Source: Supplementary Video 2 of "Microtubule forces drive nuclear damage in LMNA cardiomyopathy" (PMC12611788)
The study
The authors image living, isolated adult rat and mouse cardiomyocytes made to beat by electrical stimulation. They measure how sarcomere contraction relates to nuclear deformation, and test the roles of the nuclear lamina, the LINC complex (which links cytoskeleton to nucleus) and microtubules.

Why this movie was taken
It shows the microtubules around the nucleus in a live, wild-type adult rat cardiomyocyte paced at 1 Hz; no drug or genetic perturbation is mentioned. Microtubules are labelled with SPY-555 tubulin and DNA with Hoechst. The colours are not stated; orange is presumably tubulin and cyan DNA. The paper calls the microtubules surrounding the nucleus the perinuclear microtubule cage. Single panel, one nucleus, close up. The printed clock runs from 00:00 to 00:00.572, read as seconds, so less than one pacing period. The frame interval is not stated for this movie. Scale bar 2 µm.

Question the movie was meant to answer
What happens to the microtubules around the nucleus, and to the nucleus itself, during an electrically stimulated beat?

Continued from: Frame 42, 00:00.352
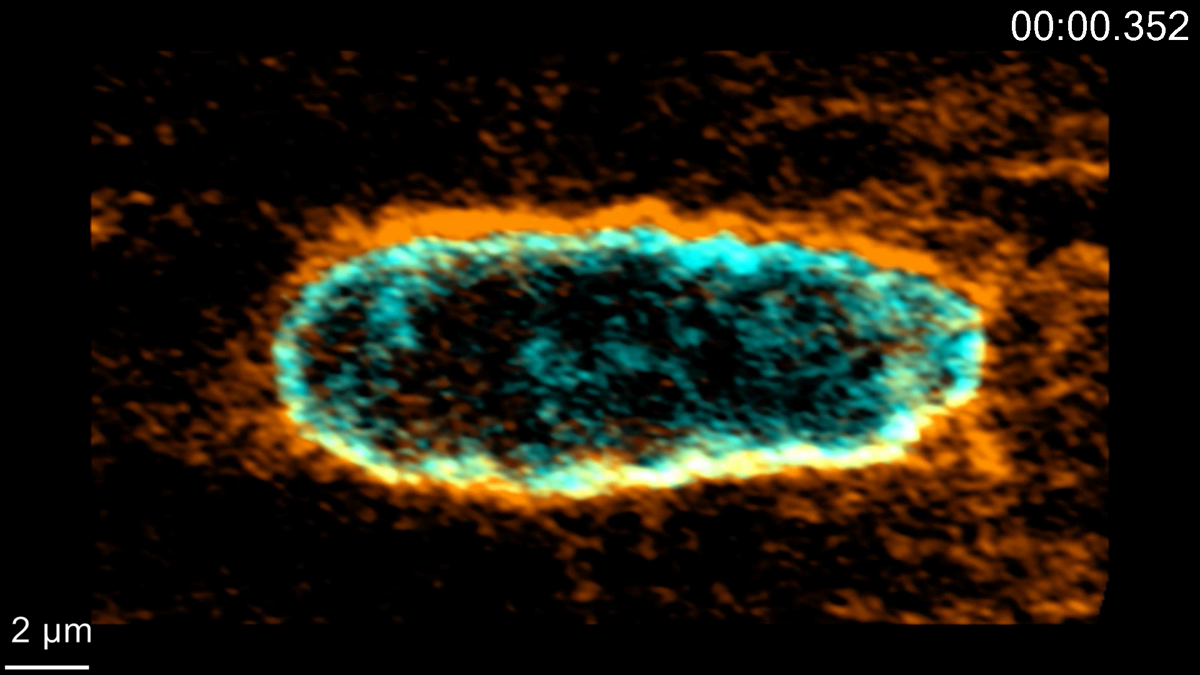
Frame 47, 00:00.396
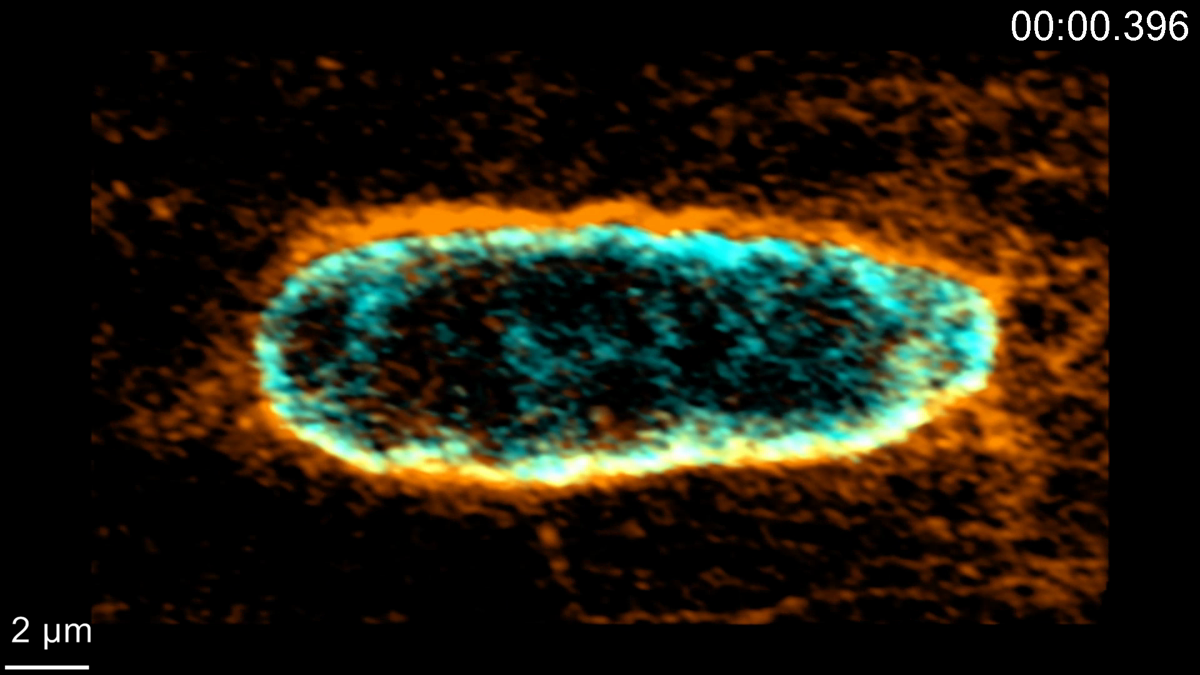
The cell is now relaxing, and the nucleus is springing back. It lengthens from about 16.9 to 17.7 µm, recovering nearly half the length it lost within 44 ms, so peak compression fell near 352 ms. Both poles move outward, the blunt one by about 0.4 µm and the tapered one by 0.3 µm, and the blunt-half chromatin focus travels with its pole. Calcium removal and crossbridge detachment probably let titin and other elastic elements re-extend the sarcomeres, while the nucleus and bent microtubules may add their own recoil; buckled microtubules are known to supply a restoring force in cardiomyocytes (PMC13070253).

The nucleus also narrows by about 0.2 µm, to slightly below its resting width although it is still 5% short. If volume is conserved, it must be thicker out of plane now, but the tubulin haze over the interior remains weak, so a shifted section or movement during the scan could contribute.

The cage re-extends with the nucleus, still apposed to it. The stepped outline below the tapered pole straightens, whereas the lower edge toward the blunt end stays uneven, so the envelope has not yet smoothed. Tubulin beyond the tapered pole begins to realign with the long axis. The oblique strand below mid-nucleus is clear again and now meets a longitudinal strand at a sharp bend, at the edge of the imaged strip. These are probably intact microtubules carried back into view rather than new polymer.

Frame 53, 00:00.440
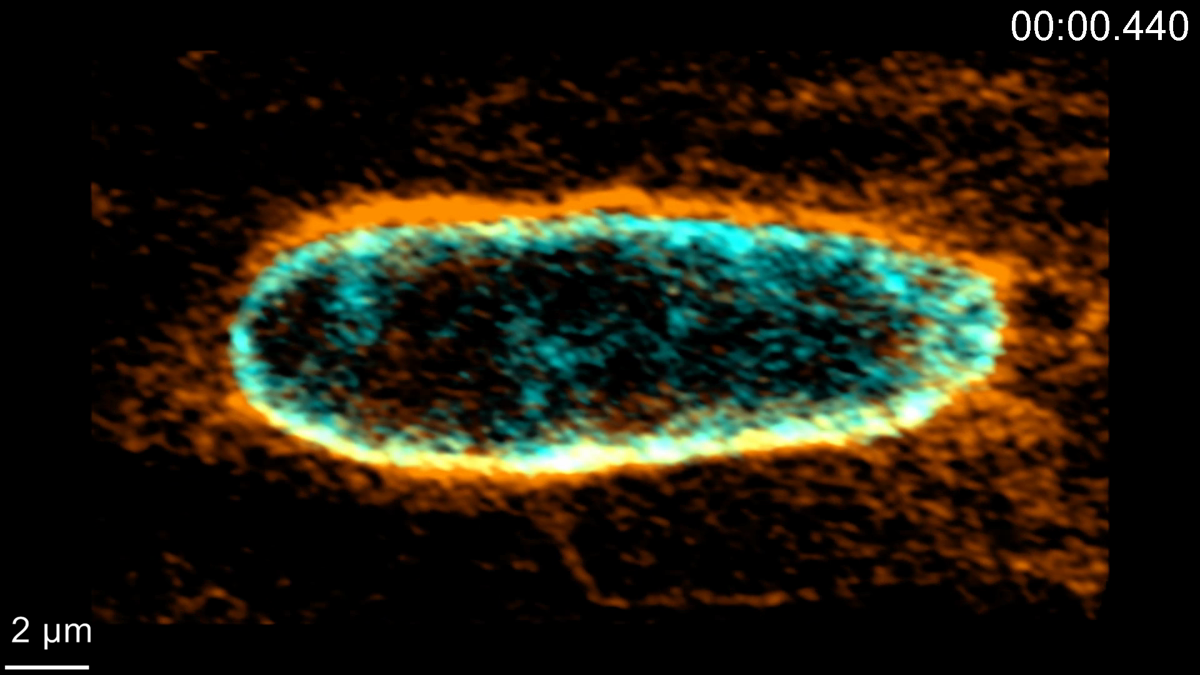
Relaxation has now restored most of the nucleus's length. It extends from about 17.7 to 18.4 µm, so roughly 90% of the compression is recovered within 88 ms of the shortest frame. The pace matches the previous interval and is about half that of the fastest compression, as expected if sarcomere re-extension follows calcium removal. The blunt pole supplies most of it, moving outward 0.6 µm against 0.15 µm at the tapered pole; the blunt end accounts for most of the remaining deficit.

The lower DNA edge, stepped since 308 ms, is smooth again, consistent with tension returning to a slackened envelope. The tubulin crest on the upper flank persists, so unlike the stepped edge it is not tied to the compression.

The cage stays apposed as both flanks shift sideways together by about 0.25 µm. This carries nucleus and cage about 0.2 µm beyond where they lay before the beat, so the return overshoots sideways even though length does not. Below mid-nucleus, the bend between the oblique and longitudinal strands lies farther inside the imaged strip, as this sideways shift predicts, but it has also moved about half a micrometre toward the tapered end, suggesting some local strand motion.

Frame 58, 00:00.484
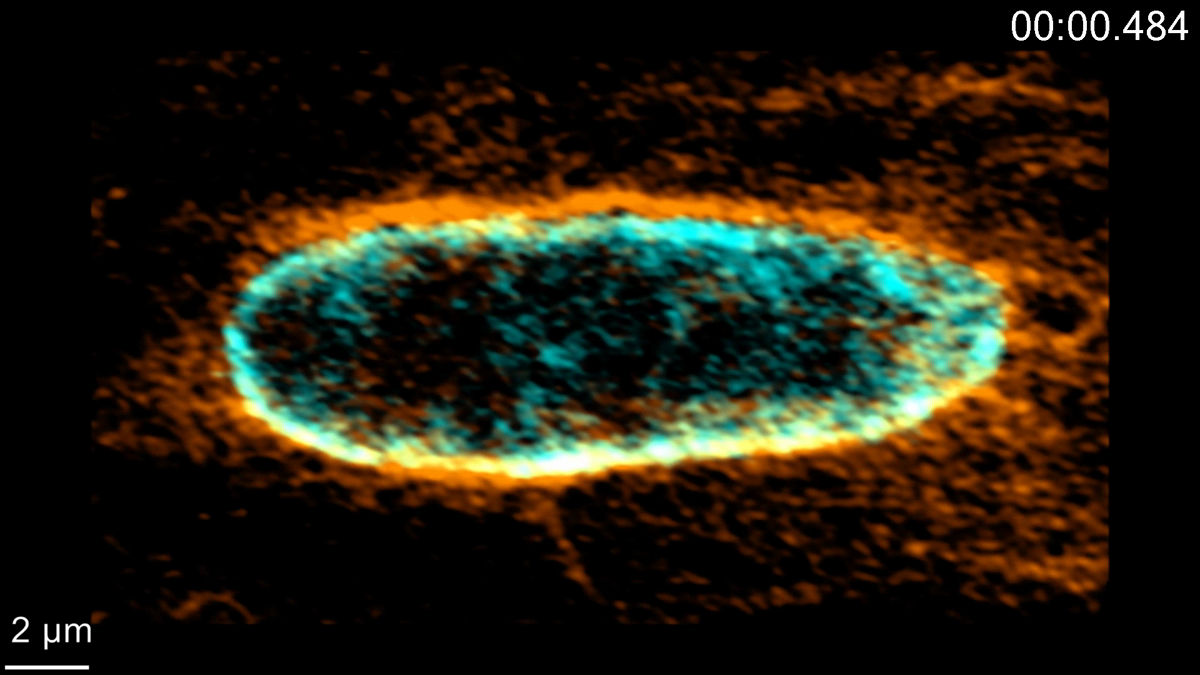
The nucleus has now regained its resting length, so this beat's axial compression was reversible. It extends by only about 0.2 µm, from 18.4 to 18.6 µm, against 0.7 µm in the previous interval, so relaxation is tapering off about 130 ms after the shortest frame. The blunt pole makes most of this last small movement. Slowing near full length is expected as crossbridges finish detaching and the elastic restoring force runs down. Sideways recovery lags: nucleus and cage still lie nearly 0.2 µm beyond their pre-beat line.

At the tapered pole the blunt end and the slight dip on its lower side give way to a smoother, rounder curve. Returning envelope tension could do this, but similar changes appeared at rest, so flicker or focus could too.

The cage still follows both flanks, and tubulin beyond the tapered pole is regaining its axial alignment. The upper crest and neighbouring dip persist at full length, as before the beat, so they are probably a lasting feature of this cage. The oblique strand below mid-nucleus keeps its root, while the longitudinal strand beyond its bend is fainter, more likely from focus or noise than depolymerisation.

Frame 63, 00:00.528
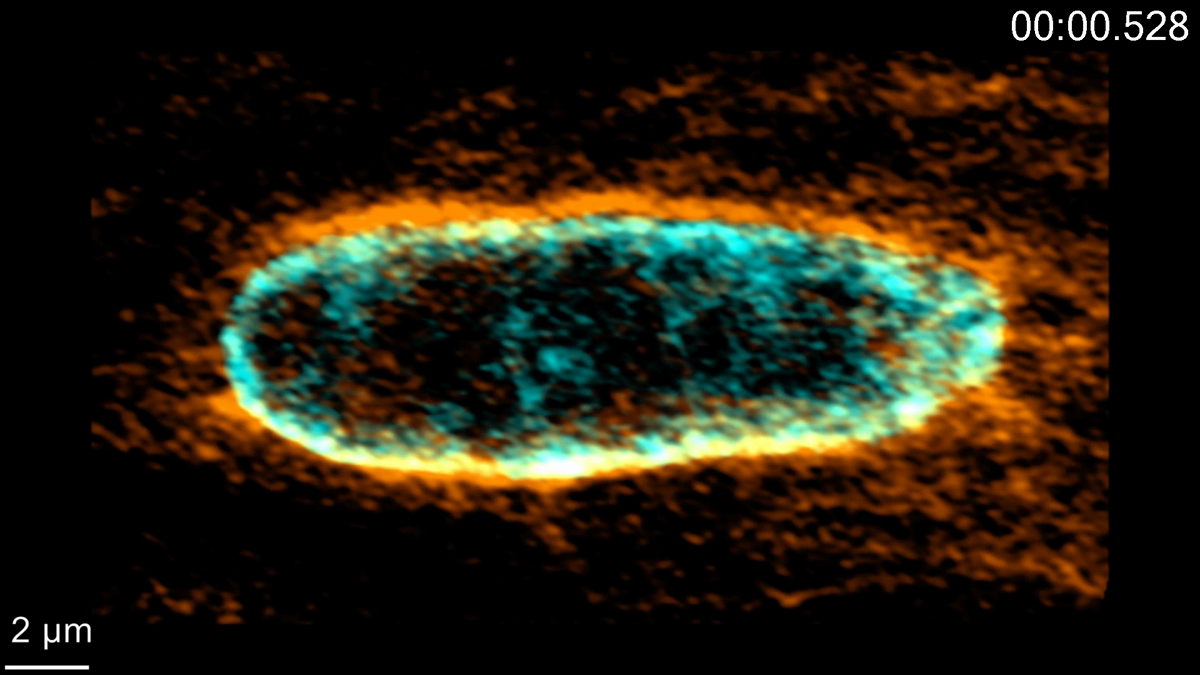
The nucleus has settled at its pre-beat length, so the beat's axial compression is over. Pole-to-pole length holds at about 18.6 µm, with each pole within 0.1 µm of its last position, and width is also steady. There is no axial overshoot or residual shortening at this resolution, and the central chromatin focus keeps its place relative to the poles, which suggests the interior is also no longer being strained.

Recovery is not complete in every direction. Nucleus and cage still lie about 0.15 µm to the side of their pre-beat position and are creeping back by only about 0.03 µm per interval, and the tubulin haze over the interior remains weaker than before the beat. Slow viscoelastic relaxation of the surrounding cytoskeleton could cause this, as could slight drift of the cell or focal plane.

The cage remains apposed to both flanks, and its upper crest is still there in the relaxed cell, as it was before the beat. The oblique strand below mid-nucleus keeps a short root but loses its outer part, while a longitudinal strand farther out is clearer. With the nucleus nearly still, focus or noise explains this better than microtubule disassembly. The lower shoulder near the tapered pole looks slightly more angular, within earlier flicker.

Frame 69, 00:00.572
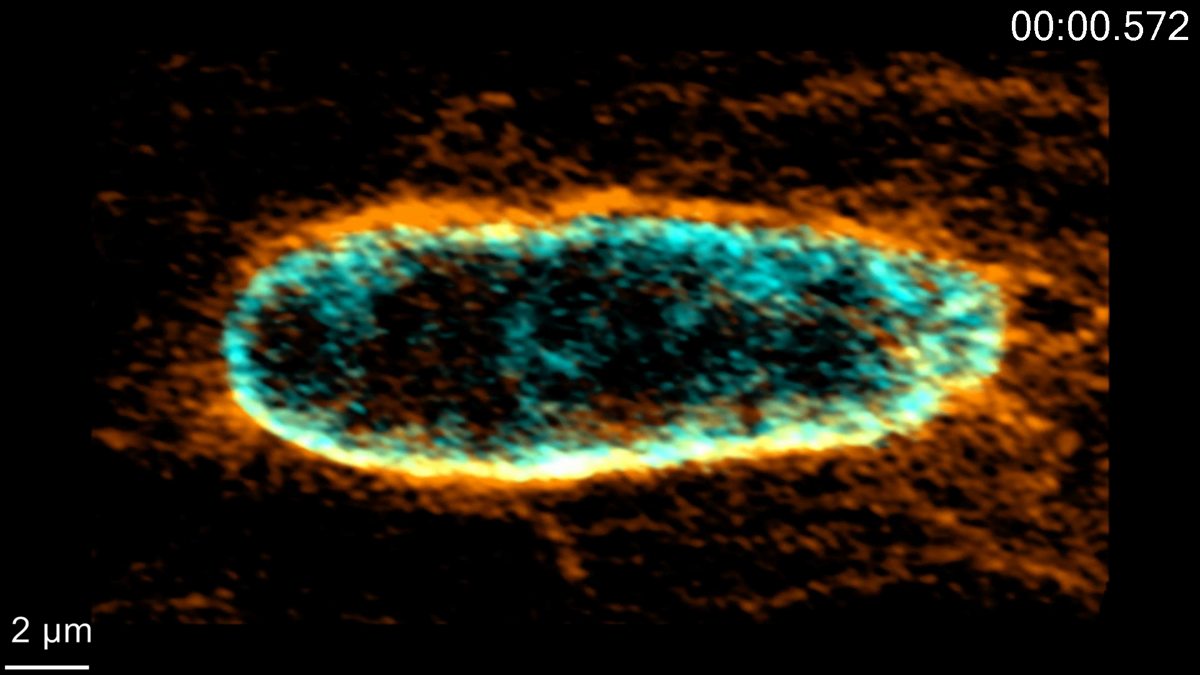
The nucleus stays at rest along its long axis as the recording ends, with its length within 0.1 µm of the pre-beat 18.6 µm and the microtubule cage still close against both flanks. Sideways, nucleus and cage have crept to within about 0.1 µm of where they began, so this slower recovery is nearly finished too. At 1 Hz, the next contraction is not due until well after this clip.

The tapered pole is blunt again, with a small notch on its lower side, although no axial strain has returned; focal change or flicker is the likely reason. The oblique strand below mid-nucleus is again traceable well beyond its root, so its earlier fading was probably not depolymerisation. The upper crest and dip also persist.

Over the whole beat, nucleus and cage shortened together by about 9% and recovered length within roughly 130 ms of peak compression, without visible cage breakage. This shows reversible, mechanically coupled movement. Without a measure of force, an elastic nucleus recoiling by itself cannot be told apart from a more viscous one pulled back to length by the re-extending myofibrils, nor can one unperturbed beat show whether microtubules press on the nucleus, protect it or simply follow it.

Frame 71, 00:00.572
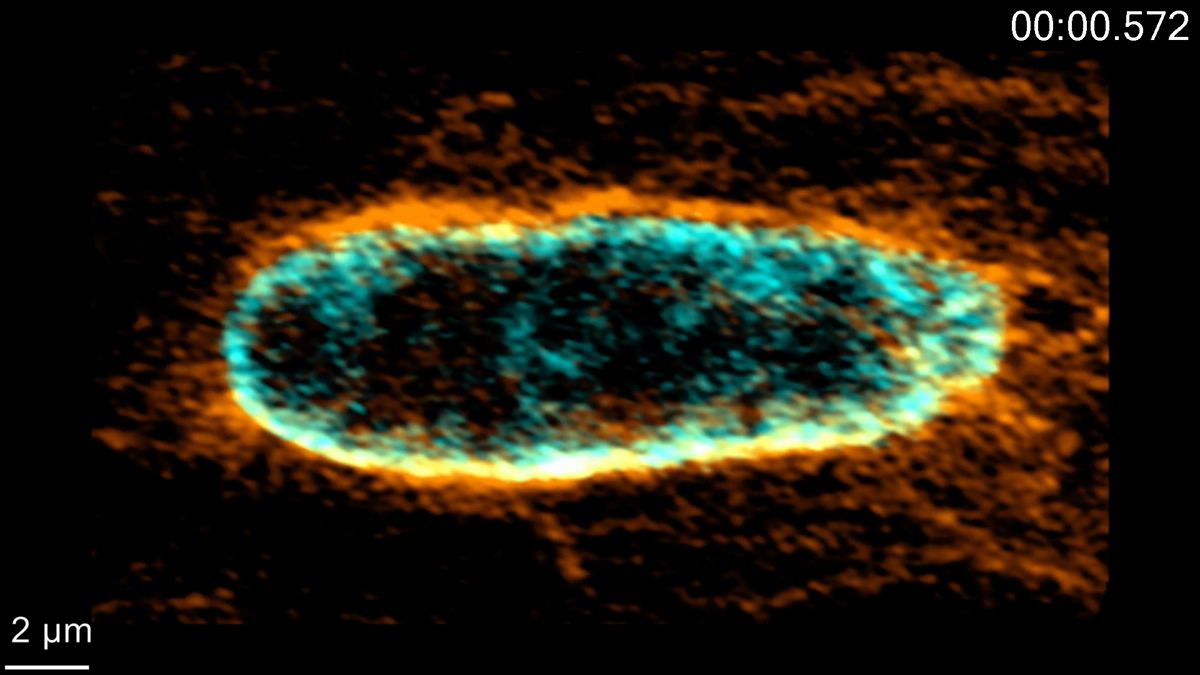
The nucleus and its microtubule cage show nothing new, because this is the same recorded moment held on screen: the clock stays at 00:00.572 and even the fine Hoechst and tubulin speckle, which flickered between all earlier time points, is identical. It therefore adds no evidence that the cell stays at rest, and the last real observation remains a nucleus back at its pre-beat length with the cage close against both flanks.

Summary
In this paced cardiomyocyte, contraction reversibly deforms the nucleus, probably through the surrounding cytoskeleton, while the microtubule cage lies close against both nuclear flanks. The nucleus stayed about 18.6 µm long from 0 to 220 ms, so most of this stretch was probably diastole. At 264 ms nucleus and cage shifted sideways together without shortening. Both poles then moved inward, reducing nuclear length to 17.2 µm at 308 ms and about 16.9 µm at 352 ms, roughly 9% below rest. Relaxation returned it to 17.7 µm at 396 ms, 18.4 µm at 440 ms and resting length by 484 ms. Sideways, nucleus and cage returned about 0.2 µm past their starting line at 440 ms and crept back to within 0.1 µm by 572 ms. The cage shortened and re-extended with the nucleus without visible breakage. Sarcomeres, calcium and the pacing pulse were not recorded here. In the study's companion movie of another paced rat cardiomyocyte, sarcomeres and nucleus shorten together by about 7% with similar timing, which supports attributing these phases to contraction and relaxation.

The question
The movie answers this partly. It shows clearly that the nucleus is compressed along its long axis and recovers within one beat, with the cage staying apposed to it (compare 176, 308 and 484 ms). The lower DNA edge becomes stepped at 308 ms, stays so at 352 and 396 ms and is smooth again at 440 ms, and tubulin beyond the tapered pole loses axial alignment over the same period. This fits bent microtubules pressing on the envelope, but slack envelope or a focal shift could look the same. The tubulin haze over the nuclear interior halves during the beat, so the optical section probably did move. The upper-flank crest and dip are present before and after the beat and are weak evidence for pressing. Whether microtubules indent, protect or follow the nucleus needs perturbation.

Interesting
First, the blunt pole travelled about 1.3 µm inward, the tapered pole about 0.5 µm. The difference is clear, but it may simply reflect whole-nucleus translation toward the cell's contraction centre rather than unequal coupling; in the companion movie the nucleus travels about 3 µm as it shortens. Tracking nearby Z-discs and repeating this with nuclei on both sides of the cell centre would separate these.

Second, in-plane width did not mirror length. Constant volume with equal expansion would add about 0.3 µm; the nucleus measured only about 0.15 µm wider, starting at 264 ms before it shortened, and at 396 ms was slightly narrower than at rest while still 5% short. The companion nucleus widened by about 0.27 µm. Out-of-plane thickening, a moving optical section or motion during the scan could explain this. I am confident of the measured width, not the cause. Gated volumetric imaging would test it.

Third, tubulin just beyond the tapered pole began to lose axial alignment at 264 ms, was least aligned at peak compression (352 ms) and largely recovered by 528 ms, while strands below the flank stayed aligned. This could be reversible microtubule buckling outside the cage, as described elsewhere in cardiomyocytes (PMC13070253). My confidence is moderate because focus may have changed. Fast multi-plane imaging with a sarcomere marker, with and without colchicine or detyrosination inhibition, could test this.

